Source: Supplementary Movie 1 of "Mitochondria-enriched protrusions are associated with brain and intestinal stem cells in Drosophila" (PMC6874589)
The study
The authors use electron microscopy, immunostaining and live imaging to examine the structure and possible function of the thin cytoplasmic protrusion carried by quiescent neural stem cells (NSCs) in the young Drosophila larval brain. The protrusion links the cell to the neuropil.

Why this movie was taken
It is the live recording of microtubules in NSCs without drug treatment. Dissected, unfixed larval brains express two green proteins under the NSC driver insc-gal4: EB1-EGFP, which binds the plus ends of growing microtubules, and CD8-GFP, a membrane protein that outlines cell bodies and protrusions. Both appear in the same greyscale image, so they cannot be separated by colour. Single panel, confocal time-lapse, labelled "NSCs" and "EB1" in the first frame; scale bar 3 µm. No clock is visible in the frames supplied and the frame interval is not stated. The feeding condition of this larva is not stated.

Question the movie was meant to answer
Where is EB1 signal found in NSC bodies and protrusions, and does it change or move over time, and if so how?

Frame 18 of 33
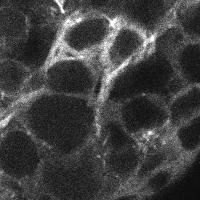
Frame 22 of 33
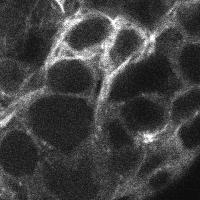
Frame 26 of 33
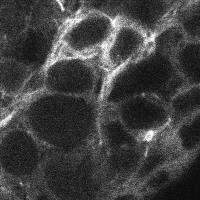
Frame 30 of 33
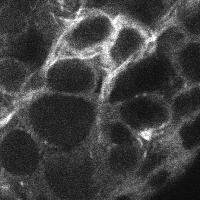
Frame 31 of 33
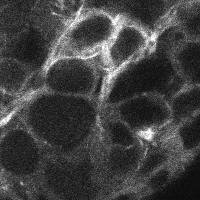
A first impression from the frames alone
Scattered perinuclear grains gather into one lasting bright focus with strands meeting it. Seen: the grains spread, band and regroup through frame 18, then form a compact patch by 19 that stays bright to 31 while strands beside it change. Inference: a microtubule-organising centre could be maturing or entering the plane, which would suit a quiescent cell being reactivated. Dynein-driven gathering of Golgi or endosomal membrane carrying CD8-GFP is equally compatible. The change from mobile grains to a stable focus within one recording is not explained by the background.

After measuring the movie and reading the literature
Centrosome grains become one lasting bright spot
In one fly brain stem cell, loose bright grains beside the nucleus give way within about half a minute to a brighter, lasting spot; the paper already shows this same spot in the same cell as a centrosome breaking up and coming back together.

What cannot be tested comes first: this is one cell in one focal plane, with two green proteins in one channel and no centrosome, Golgi or cell-cycle marker. The spot's identity, its depth and any reactivation are therefore inference.

What is seen is real. Beside the nucleus of the lower-right stem cell, bright grains already form a small cluster in frame 1. They spread by frames 4-7, partly regroup, form a band at 14-17, and over frames 19-24 become one brighter patch that lasts to frame 31. The brightest-box signal doubles without overlap between early and late frames, while neighbouring cytoplasm stays level. Of the four spots the authors arrow as centrosomes in this field, only this one doubles.

Two parts of the first description need changing. The grains were not scattered from the outset, so this is dispersal and regrouping, not a one-way maturation. And signal at the site rises about 1.8-fold, so gathering of grains already in the plane cannot be the whole story: material was recruited or came into the section. The tissue drifts and other structures change slowly, and a second spot rises 16% at about the same frame. There is no jump in the rest of the field, but local movement in depth remains a live rival.

The likeliest identity is a centrosome or similar microtubule-organising centre. Strands meet it, and movement along one strand leans away from it, though without a shuffled null. One aster in the activated neuroblast of Movie 2 brightens in a similar way. Against this, marked centrosomes in Fig. 3 are small dots, and membrane carrying CD8-GFP could look the same. No other movie shows quiescent cells, so repetition cannot be tested.

The source paper already reports the event. It says centrosomes in NSC bodies appear to fragment and coalesce, citing this movie, and Fig. 4c shows this very cell, highlighted in Fig. 4a, passing from cluster to band to compact focus. Only the net rise in signal is unreported there, and its cause is unresolved.

Elsewhere, dynein-driven coalescence of pericentriolar clusters is shown in human cells, and cycling fly neuroblasts mature an active interphase centrosome. A review says centrosomes of newly hatched quiescent cells do not nucleate microtubules, so the paper's centrosomal reading is itself open; this movie cannot settle it. Volume imaging with a centriole marker and a Golgi marker in separate colours would. Verdict: real, in the source paper, low remaining novelty.

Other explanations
1. Focus or local tissue movement brings an existing compact body into plane, about 25%. For: signal rises about twofold; field drift about 2.6 px in y and 2.1 px in x; the process falls 122 to 111, the upper MTOC area rises 91 to 102, and the nuclear section shrinks from about 1,765 to 1,435-1,620 px; a second spot shows a +16% step at about frame 19. Against: 0 of 3 other arrowed spots doubles and lag-3 correlation outside the site has no jump (0.976-0.985). Local z movement cannot be excluded.
2. Golgi or endosomal membrane carrying CD8-GFP gathers, about 15%. For: granular look, shared colour, doubt over centrosome activity in qNSCs. Against: strands meet the focus; Movie 2 comparison. Not testable here.
3. Mitotic maturation or reactivation of this cell, about 5%. Nothing positive supports it; the nucleus persists and no spindle forms by frame 31.
4. Noise, splice or contrast artefact, below 1%: flat controls, no frame jump.

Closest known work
Nearest: PMC6874589 (source; text passages and Figs. 3, 4 opened): same cell, movie and event, called centrosome fragmentation and coalescence. Left as new: only the measured net rise (about twofold, 1 cell), with focus not excluded.
PMC9307276 (opened in passages): PCM clusters coalesce by dynein into one MTOC; human RPE1 cells without centrioles.
PMC10074082 (opened in passages): cycling fly neuroblasts keep one active interphase centrosome and mature it before mitosis; not quiescent.
PMC10913722 (opened): review, qNSC centrosomes immature and microtubules mostly acentrosomal; conflicts with the source's reading.
PMC5823460 (opened in passages): PLP clouds organise interphase microtubules at fly centrioles; no such event in the passages read.
PMC9555638 (opened in passages): possible centriole fragmentation in hyx-depleted mitotic NSCs; a mutant.

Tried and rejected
Bleaching, scaling and splice: rejected. Rearrangement of constant signal: rejected, excess rises 1.76-fold. Whole-field focus jump: not seen outside the site, but local z movement stays open and a second spot steps by 16%. Rg was uninformative. First strand kymograph invalid, path off the strand; re-run on the strand with an added-spot control gives only an outward lean. Eight literature searches did not return the primary papers on acentrosomal or Golgi-dependent microtubules in qNSCs.

